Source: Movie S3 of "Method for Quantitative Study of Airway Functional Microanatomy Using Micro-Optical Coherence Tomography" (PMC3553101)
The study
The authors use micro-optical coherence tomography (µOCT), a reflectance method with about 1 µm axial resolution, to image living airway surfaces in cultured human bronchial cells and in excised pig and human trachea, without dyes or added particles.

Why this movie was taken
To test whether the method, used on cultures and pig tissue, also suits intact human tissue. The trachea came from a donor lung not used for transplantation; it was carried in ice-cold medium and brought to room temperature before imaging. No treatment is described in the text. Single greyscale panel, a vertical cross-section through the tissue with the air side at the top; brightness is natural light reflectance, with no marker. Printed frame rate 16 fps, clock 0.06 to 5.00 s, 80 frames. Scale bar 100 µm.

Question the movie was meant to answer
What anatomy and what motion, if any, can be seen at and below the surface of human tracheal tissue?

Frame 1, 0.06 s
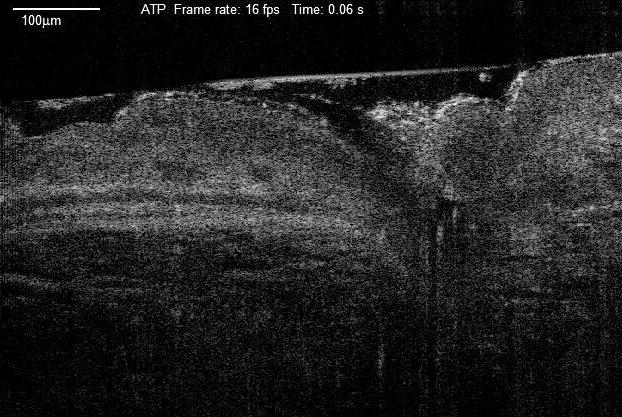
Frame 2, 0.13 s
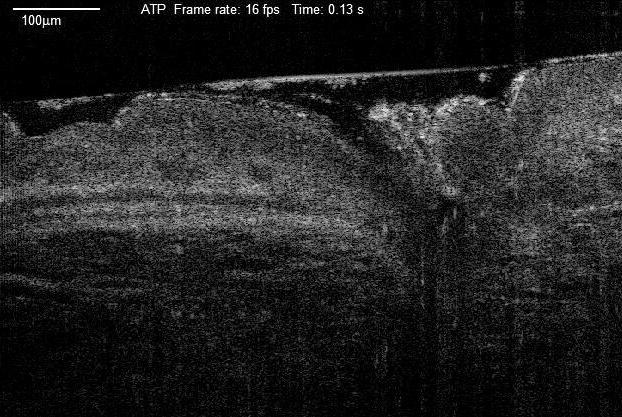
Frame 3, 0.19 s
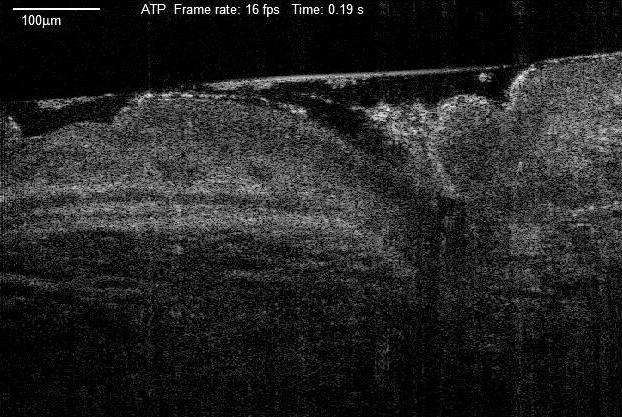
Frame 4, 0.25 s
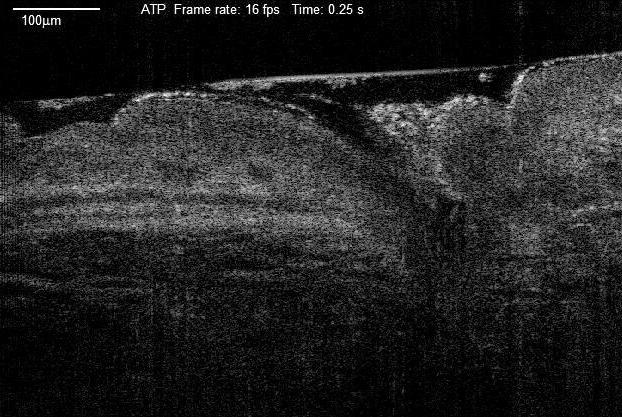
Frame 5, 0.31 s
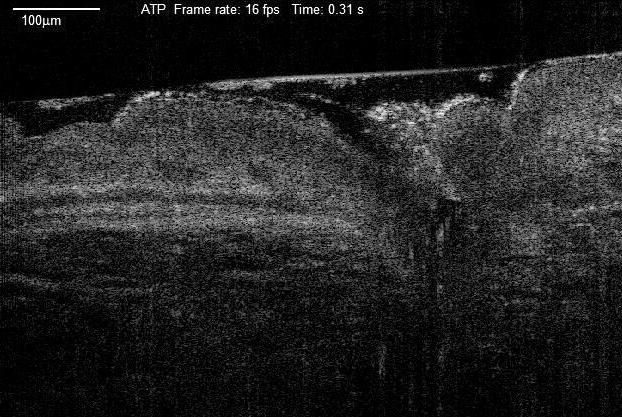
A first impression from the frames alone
The deep flicker uses two recurring sites, an upper one under the small mound and a lower one toward the left mound. Seen: in frames 1, 39, 43, 48, 52 and 70 the signal forms two separate bright lines in an oblique pair, by eye about 18 µm apart sideways and 20-25 µm apart in depth. In frames 21, 25, 30, 37 and 50 one compact reflector or column dominates. The notes treat this as one reflector that bends and splits. Inference: two fixed sites lighting together or in turn could be the facing walls of a narrow ciliated duct, or two ends of a mucus strand swinging in a small lumen. Known from other work: airway gland ducts open to the surface, and their outer part can be ciliated. Shadowing or dynamic scattering from the wedge above could also produce the pair.

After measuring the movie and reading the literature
Deep flicker is a ghost of surface cilia
The paired bright flashes that seem to beat in a dark pocket below this human tracheal surface are almost certainly an optical ghost of the moving surface directly above, redrawn at about twice its depth: 92 of 96 flashes occurred when the matching surface point was brighter than usual.

The movie is a cross-section of human trachea. Below the tip of a mucus-filled cleft lies a dark patch in which bright specks flash. The first reader saw two fixed sites and suggested the facing walls of a narrow ciliated duct.

The limits come first. No raw spectra exist, so the optical cause cannot be tested, and none of the four other movies gave a convincing repeat. The claim concerns this one movie.

The flashes are real image signal, not noise; the lower part is rhythmic at 3.0 Hz, possibly aliased. But they do not occupy two sites. They fall along one continuous oblique band with about three preferred positions, and a clear pair appears in only 11 of 80 frames. The upper and lower ends flicker at different rates without a fixed phase. Taken alone, this would resemble independent groups of cilia on a sloping wall.

The deciding question is what else flickers in the same columns. The surface of the small mound, some 110-120 pixels higher, brightens in the same frames. In 92 of 96 flashes the matching surface point was above its own median. Neighbouring columns gave 49 and 42, shifted times 47 on average and 64 at most, and the wedge tail just above only 40. Deep position is about twice surface position (factor 2.0, bootstrap range 1.9-2.2), a third copy lies deeper, and all three fit multiples of depth from one zero line just above the picture. The mucus wedge to the left gives the same numbers.

Some measurements went the other way. Direct ridge fits gave lower slopes (1.60 and 1.24), the right cleft did not show the law clearly, and the surface leaves 20-49% of deep variance unexplained, though without a clear rhythm.

Tissue has no reason to follow depth multiples. A detector that clips or responds nonlinearly to a bright surface does, by producing harmonics (established knowledge; PMC4179091 describes saturation artefacts from bright surfaces). Rising ghost brightness and stronger modulation at depth fit this. A double reflection is possible, but is equally an artefact.

The different rhythms are probably real surface ciliary or mucus motion projected to a false depth (inference). The dark patch makes the ghost visible; whether it is a lumen stays open. The paper shows cilia in a human gland duct in a static figure, and a keyword search found no mention of ghosts. The lesson is modest: rhythmic signal beneath a bright ciliated surface should be checked against multiples of surface depth before it is called a ciliated duct.

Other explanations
1. Two facing ciliated walls of a narrow duct: about 2%. For: rhythms of different frequency in a dark patch; the paper labels cilia in another human gland duct. Against: 92 of 96 flashes match the surface point above; depth doubling; no clear residual rhythm.
2. Swinging mucus strand: about 1%; same objections.
3. Shadowing or dynamic scattering by the wedge or surface as sole cause: about 2%. The wedge tail is at chance (40 of 96); the surface correlation is positive, whereas shadowing predicts negative; tissue between does not follow. Vertical streaks do add some signal in these columns.
4. Same-spacing ghost copy (etalon): fits worse, r 0.26 vs 0.48; bootstrap factor excludes 1 (range searched 1.4-2.6).
5. Noise: rejected at the lower site, p 1e-6.
6. Double reflection rather than detector harmonic: not separable here; also an artefact.

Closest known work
Nearest: PMC4179091 (opened): spectrometer saturation gives false signals in OCT, including from the bright surface of finger skin. Same: artefact from a bright surface. Differs: static, no depth-multiple law in the text, no cilia.
PMC6701519 (passages opened): ghost copies of the surface, vertically offset by fibre cross-coupling; here depth is multiplied.
PMC8081289 (abstract only): saturation streaks.
PMC3553101 (source, opened): ciliated human gland duct, no ghost discussed.
PMC12580178 (passages opened): dynamic OCT of human airway; no such ghost in the passages read.
Left as new: only that in this one movie a moving ciliated surface produces a ghost that mimics deep ciliary beating.

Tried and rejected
Two clusters (three fit better). Upper-lower phase locking (none). Shadowing by the wedge tail. Same-spacing copy. A static bright dot under a bright surface spot in Movie S4 (121 vs about 80 beside it) looked like another example but does not follow the surface spot in time (r 0.02), so it is not counted; it does follow the streak above (r 0.53). One script failed and one returned no printed output and was rerun.

